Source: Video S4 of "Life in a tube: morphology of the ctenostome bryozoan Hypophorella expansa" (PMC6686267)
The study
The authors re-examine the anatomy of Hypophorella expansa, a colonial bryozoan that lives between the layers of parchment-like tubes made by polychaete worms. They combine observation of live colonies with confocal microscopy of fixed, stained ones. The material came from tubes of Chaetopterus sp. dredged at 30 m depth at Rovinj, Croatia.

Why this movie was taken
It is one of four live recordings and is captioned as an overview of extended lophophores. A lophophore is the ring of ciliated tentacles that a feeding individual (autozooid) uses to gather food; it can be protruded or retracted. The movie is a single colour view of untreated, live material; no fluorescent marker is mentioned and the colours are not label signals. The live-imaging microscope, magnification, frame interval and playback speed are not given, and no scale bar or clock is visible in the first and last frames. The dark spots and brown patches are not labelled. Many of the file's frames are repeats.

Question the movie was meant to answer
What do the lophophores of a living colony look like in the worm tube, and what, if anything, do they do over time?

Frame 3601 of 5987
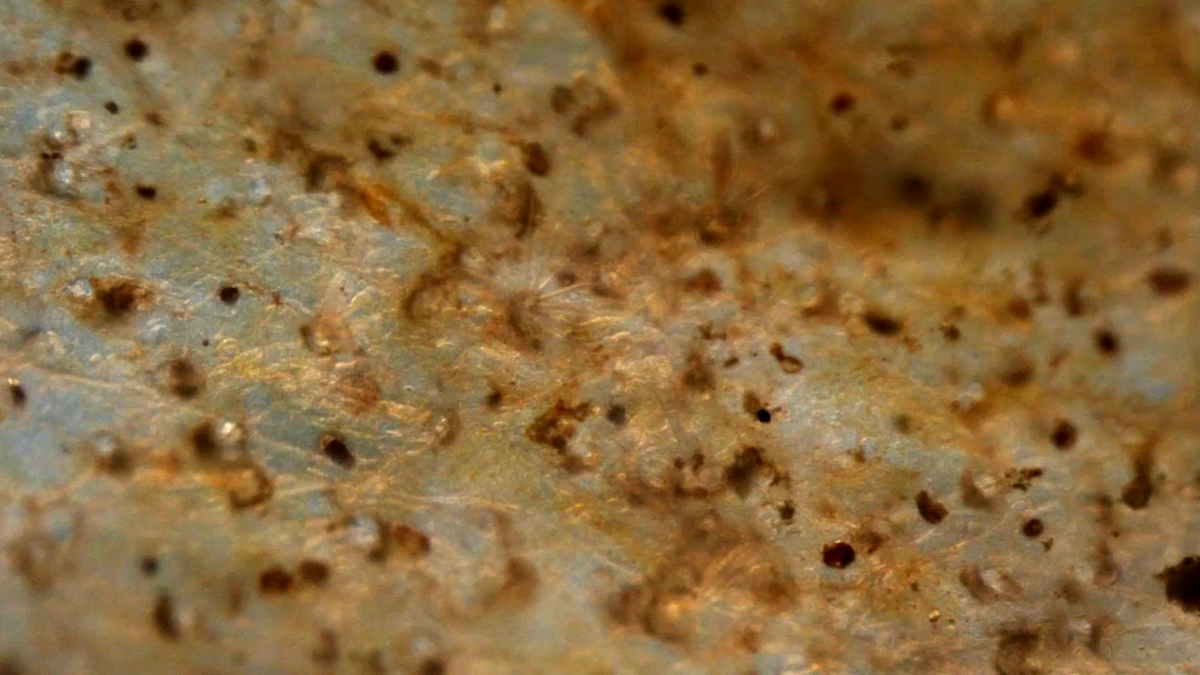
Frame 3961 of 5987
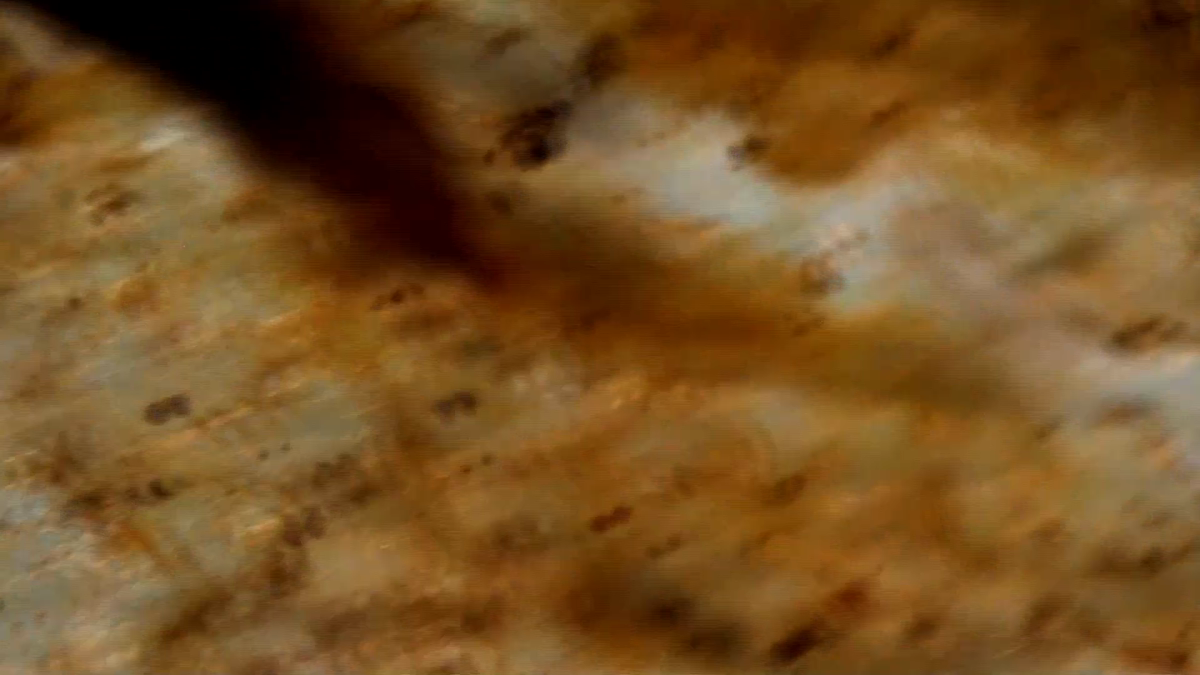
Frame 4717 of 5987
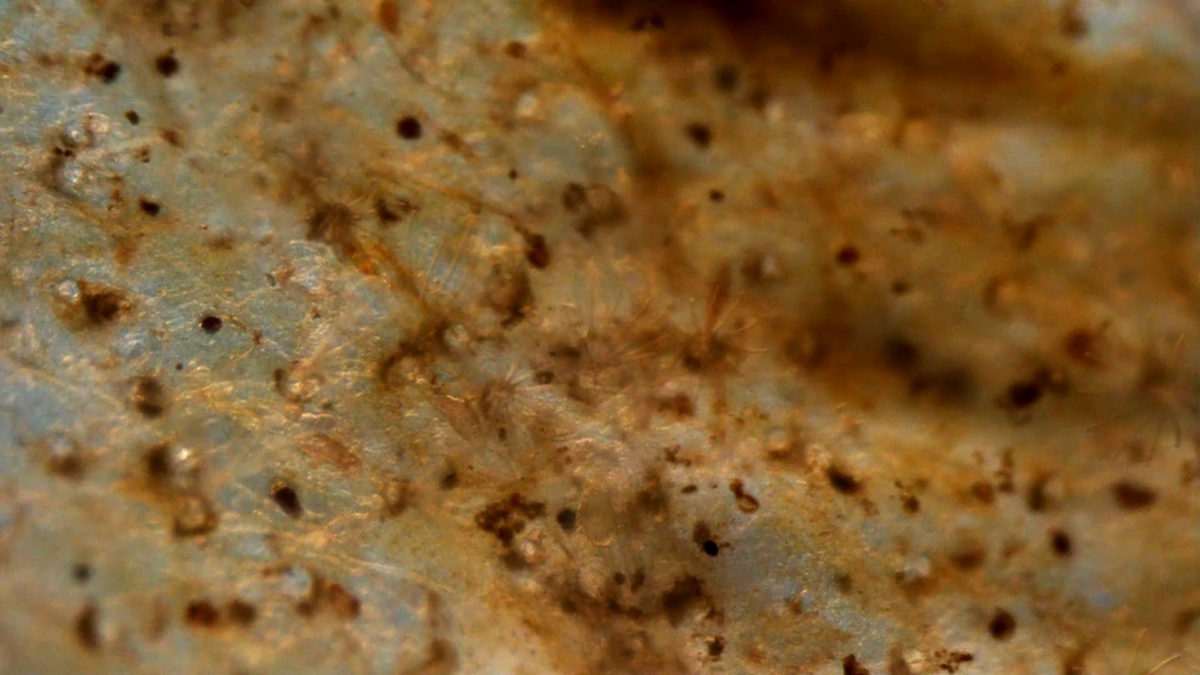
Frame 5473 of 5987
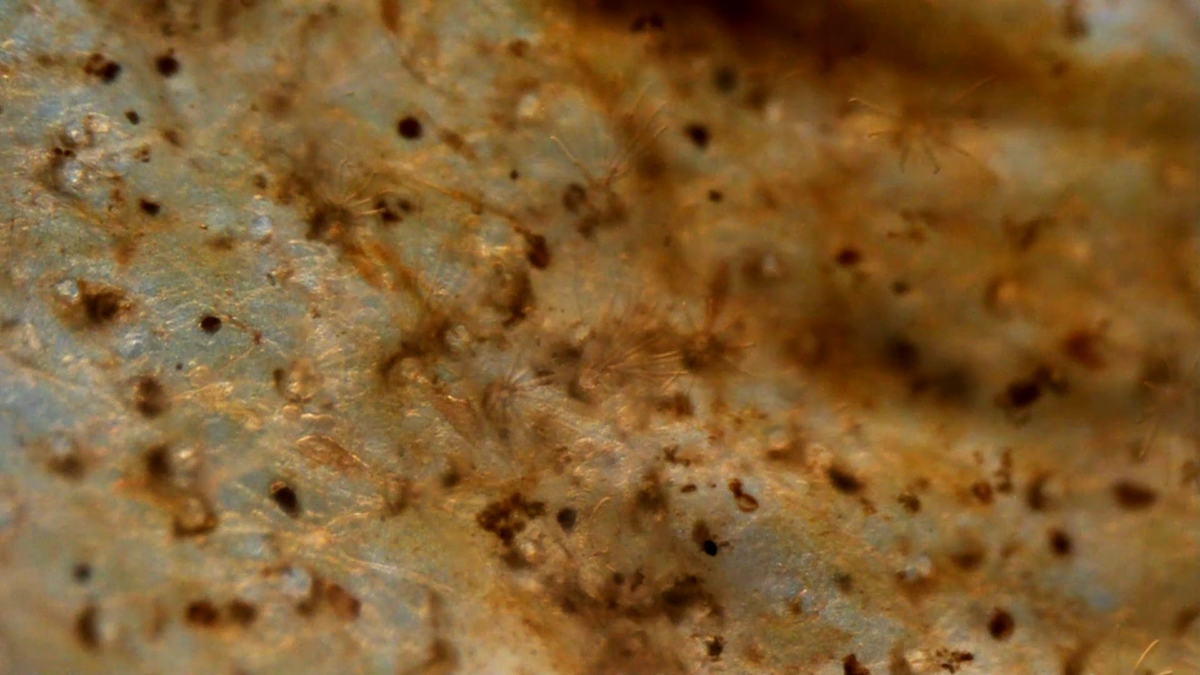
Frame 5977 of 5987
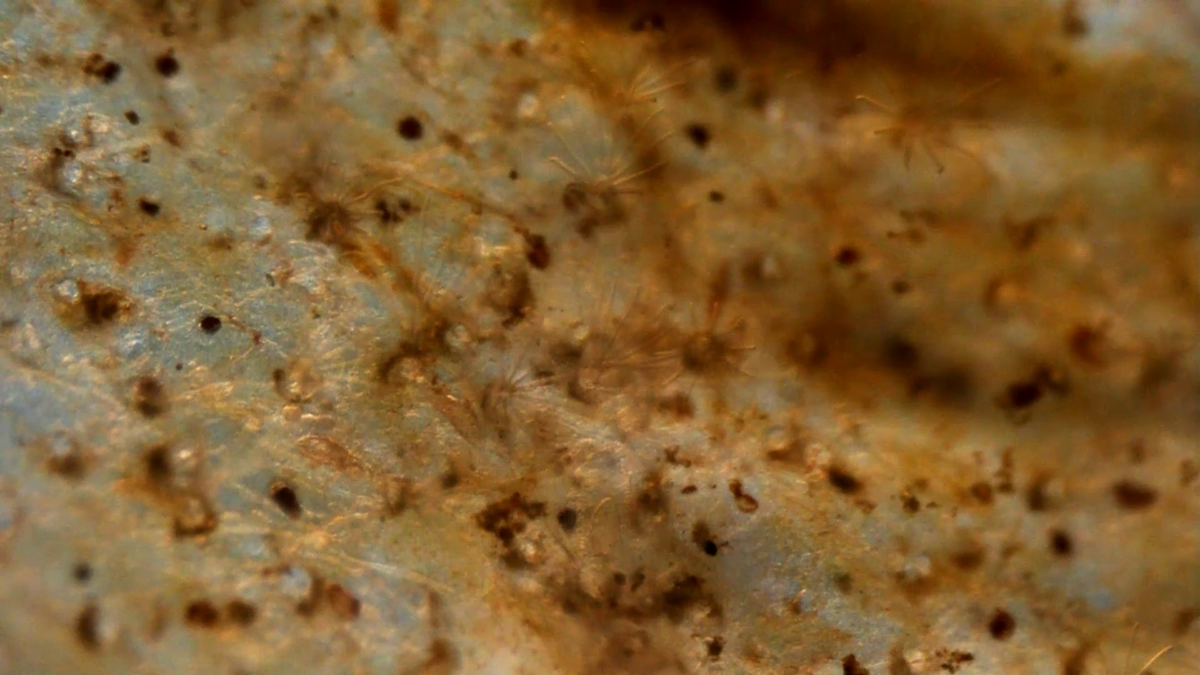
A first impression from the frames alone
A round dark spot pales and darkens again at least twice while nearby spots stay dark. The spot is dark at 4717-4781, paler at 4952 and 5123, dark from 5294 to 5635, paler at 5806 and dark at 5977. Its neighbours stay dark in the same frames, so lighting is an unlikely cause. It may be a hole through a tube layer that something pale repeatedly fills or passes behind: part of a zooid, the worm, or another tube dweller. The species is known to gnaw through tube layers, so the spot could be a bore hole in use. That is a guess, as the spots are unlabelled.

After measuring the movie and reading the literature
Blurred drifting patch veils a dark spot
A dark spot on the worm-tube wall seems to fade twice, but a see-through, blurred patch wanders across the wall and covers it each time, so the spot itself need not be changing.

What could not be tested comes first: there is no focus series, so "in front of the wall" is inferred, and nothing shows what the veiling body is.

The dark round spot does appear to fade and recover twice. With the camera still, its centre rises from about 12 grey levels to about 40 between roughly frames 4905 and 5280, and again between 5625 and 5875, while its ring and the nearest dark spots hardly change. The first reader saw this correctly.

The bore-hole explanation fails because the change is not confined to the spot. Mapping local texture contrast reveals one roundish patch of lowered contrast that moves over the wall. Located with the spot masked out and without forcing continuity, it still moves smoothly, with no jump above 40 px in 141 steps. It lies within 50 px of the spot in 58 of 58 pale frames and farther away in 75 of 75 dark frames. The patch dims other things too: 21 of 21 other wall features on its path lose about 40-61% of their contrast as it passes, like the spot's 41%. That control is partly circular, since the patch is found from wall texture; the masked spot is not.

The manner of fading fits an overlay. The spot loses a third of its total darkness at nearly constant size, and the inferred red and green overlay levels agree between the two episodes. The left side pales first on 2 of 2 arrivals and the right side darkens first on 2 of 2 departures.

Some measurements were less kind. The patch has almost the wall's colour, so brightness maps show no clear body. Its earlier passage from the right, 4321-4561, is smooth when tracked backwards but weak at the start, and a forward tracker failed. Other dark features lose contrast at other times, including one far from this patch; those remain unexplained. In two companion films none of 6 detected spots faded, a weak test.

A translucent, defocused body crossing the view explains both episodes of this one spot, at about 95%. Because the patch ranges over hundreds of pixels while the nearest crown stays put, it is probably loose mucus, debris or a small animal; Chaetopterus tubes hold mucus-net feeders and many guests.

The paper describes brown-rimmed boreholes and cites this video, but mentions no fading spots or drifting bodies in the passages and live figures examined. Its labelled boreholes are pale discs with brown rims, so even the black spot's being a borehole is unproven. Biological interest is low.

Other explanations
Bore hole in use, or a pale body behind the spot: about 0.02. For: boreholes are real here and the paper cites this video for them. Against: 21 of 21 other wall features on the path also fade, and texture outside the spot fades with it.

Tentacle or crown in front: 0.02. For: a crown sits at about (330,240) with moving tentacles. Against: the patch is broad and structureless and moves hundreds of px while that crown stays put.

Local refocus or warping of the sheet: 0.01. Against: darkness is lost rather than spread, and the patch travels.

Compression or lighting: under 0.01. Against: ring and nearby spots are stable, and the path is smooth.

Identity of the veil (mucus or debris in feeding currents, or a small animal): not separable from this film.

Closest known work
PMC6686267 (opened, source): same animals and movie; reports boreholes and protrusion through them, not fading spots or passing bodies.
PMC5292031 (opened in passages): Chaetopterus tubes shelter many symbionts (about 28 species reported) and have continuous water flow, and the worm feeds with mucus nets. So loose mucus or a guest animal in a tube would be ordinary; the paper does not concern this bryozoan or optical veiling.
PMC11258195, PMC10689564 (abstract openings only): boring ctenostomes in shells; no fading hole mentioned there.
What is left as new: nothing biological, only that this spot's fading is an overlay.

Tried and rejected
Raw brightness difference maps and a patch-aligned mean image gave no body outline. A coarse survey of earlier segments showed changing patches but no clear single wanderer. Forward tracking from 4321 failed by locking on a static feature, and a first control-feature test in the same call returned no features; both were redone in a check. The dark feature near (1068,464) at about 681 also pales but changes shape and may be a different event. Spot (284,495) at 4500-4561 is not explained by this patch, which was elsewhere.

